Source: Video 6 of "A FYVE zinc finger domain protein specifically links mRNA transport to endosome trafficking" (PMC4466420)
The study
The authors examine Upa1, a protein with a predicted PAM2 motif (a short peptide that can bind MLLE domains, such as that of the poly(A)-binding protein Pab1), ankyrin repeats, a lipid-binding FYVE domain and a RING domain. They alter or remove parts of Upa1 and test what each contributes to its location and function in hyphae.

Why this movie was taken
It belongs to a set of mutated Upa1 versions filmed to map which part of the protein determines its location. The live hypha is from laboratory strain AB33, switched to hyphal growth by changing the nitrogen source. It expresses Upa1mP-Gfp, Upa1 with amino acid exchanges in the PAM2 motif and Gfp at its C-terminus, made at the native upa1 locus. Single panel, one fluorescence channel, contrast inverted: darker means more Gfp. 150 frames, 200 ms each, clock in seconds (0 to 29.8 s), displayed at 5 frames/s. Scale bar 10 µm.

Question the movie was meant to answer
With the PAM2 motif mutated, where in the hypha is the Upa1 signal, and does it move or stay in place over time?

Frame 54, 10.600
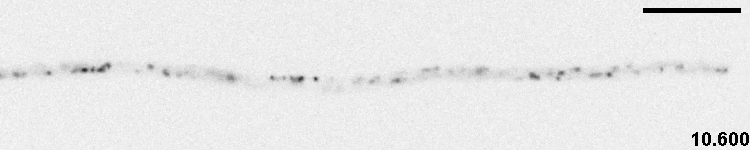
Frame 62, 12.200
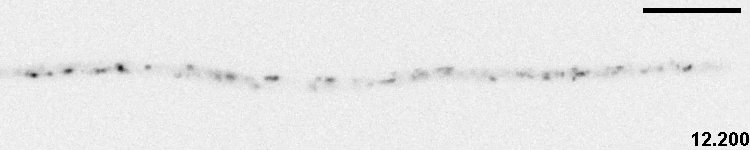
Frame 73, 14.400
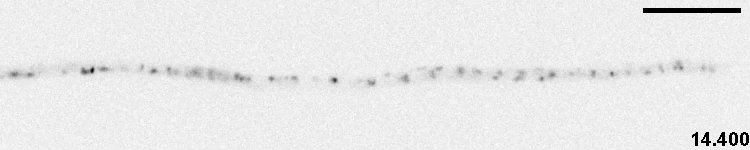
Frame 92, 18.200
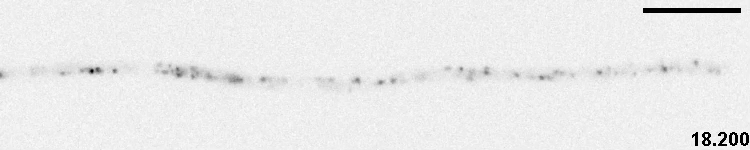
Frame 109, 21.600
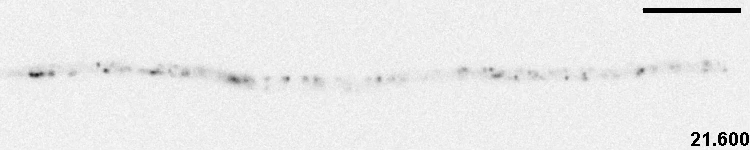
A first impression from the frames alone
Separate episodes of gathering and resting recur at nearly the same rear position. The very intense spot at 11.0 s, the carrier resting from about 14.4 to 20.6 s, a slow or resting spot at about 24.6-28.0 s and the final intense spot in the close-up at 29.8 s all lie within about 1 µm of each other. The 20.6 s departure in between is visible, so this is not one permanently fixed aggregate. If the position itself makes carriers stop and bunch, the transient peaks are not purely random crossings. A local overlap of opposing microtubules, where motors could engage both ways, is one guess; other work describes antiparallel microtubules in the middle of U. maydis hyphae.

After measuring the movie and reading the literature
Repeated stops at one spot, not beyond chance
Of four bright or resting events seen near one point of a fungal thread, two are carriers passing by and two are ordinary stops, and two stops that close together are not more than chance can give.

Two limits come first. The proposed cause, a local overlap of opposing microtubules, cannot be tested because only Upa1 is labelled. And the repeat consists of two stops in one hypha.

Upa1mP-Gfp marks carriers, endosomes according to the paper, that run both ways at about 2 µm/s. The first reader saw four episodes at nearly one place, about 65 µm from the visible end. The positions are right: all four lie within about 1 µm. But only two of four are slow or resting. At 11 s two opposing streams meet; the local signal doubles and falls while the surrounding 6 µm stays nearly constant. At 29.8 s a carrier passes at a steady 1.94 µm/s (R²=0.995). Between these, one carrier rests for about 6 s, and another, probably different, is slow for about 4 s while wandering about 0.9 µm.

Is the place special? A detector that finds the immobile spots of the benomyl movie finds six strong rests in this hypha. Two within a micron are expected in about a third of random placements (p=0.35), or a fifth with a 0.5 µm window. At the site 2 stops go with 12 fast passages, elsewhere 13 with 265: a 3.4-fold excess, p=0.16 even without correcting for the choice of site. Outside the two slow carriers the slow fraction is ordinary (62nd percentile).

Some measurements lean the other way. This is the only one of 54 windows with two stops. Tests fixed at the site reach p<0.05 in three of five settings, though the site was picked from the same data. Mean and variance over the movie peak there, an excess that becomes ordinary only when all named episodes are removed. One further rest would have given p=0.02. So a weak stopping site remains possible, but it is not shown.

Rests of over 4 s also occur in all four moving controls opened (Videos 1, 7, 10, 16), so the PAM2 mutation is not required for resting. Clustered rests appeared in one of the four, at one setting only.

The source paper plots this movie in Figure 4—supplement 1G, where the rest and the 11 s peak can be seen but are not discussed; a second Upa1mP kymograph is in Figure 3—supplement 7D. Pausing and turning on antipolar bundles are established for this fungus. Fixed pause sites are known in worm axons, where at least five pauses and ten passages were required.

Conclusion: real, ordinary stops and crossings, most likely coinciding by chance (about 72%).

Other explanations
A. Weak local stopping site (microtubule end, overlap, obstacle): about 19%. For: two stops and several reversals within 1 µm, point estimate of stopping 3.4-fold. Against: p=0.16 before correction, most carriers pass, no slow ridge at other times. Cause untested.
B. One episode leads to the next: about 8%. For: after the 11.0 s crossing a dark track reaches x≈121 at 12.4 s, and a dark track leads from there back to x≈92 and rests; reversal and crossing at x=121 cannot be told apart. The resting carrier could also hinder others. Against: fast tracks appear on both sides of it and in both directions during the rest, and it had left before the second slow carrier came.
C. Fixed aggregate or camera artefact: <1%. The carrier arrives and leaves, and no line runs through the movie.
D. Effect of the PAM2 mutation: no evidence. Rests occur in wild-type Upa1 (Video 1), and in Videos 7, 10 and 16; frequency between strains was not tested.

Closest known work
Nearest in this organism: PMC4148197 (opened, passages), review: U. maydis endosomes run mostly on antipolar microtubule bundles, hopping reverses direction, and they usually pause before rebinding a motor. Same: pauses and turns. Differs: no micron-sized fixed site.
Nearest to the claimed effect: PMC7873188 (opened, passages), worm axons: places of repeated pausing are taken as microtubule ends, requiring at least 10 passing and 5 pausing vesicles, and most vesicles pass. Here there are 2 stops, below that standard.
PMC5476193 (opened, passages): modelling review, unipolar ends and antipolar centre, hopping and turning prevent clusters.
PMC5482975 (opened, passages): endolysosomes pause at tight microtubule intersections; microtubules were imaged, other cell type.
PMC3762337 and PMC10662051 (abstracts only): pauses and reversals at antiparallel overlaps, and from opposing motors without regulators, in vitro.
Left as new: nothing shown; only the untested possibility of a fixed stopping site in this hypha.

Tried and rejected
First crop and first script missed the hypha or failed. Mean and variance projections look like a hotspot, but the excess largely disappears when the named episodes are left out. First injection control added too few detected rests; repeated with a copy of the real resting carrier, where a third injection merged with neighbours and did not add to the count. Passage counts are lower bounds because tracks overlap. At site-fixed testing 3 of 5 settings are below p=0.05, set aside because the site was chosen from the same data.

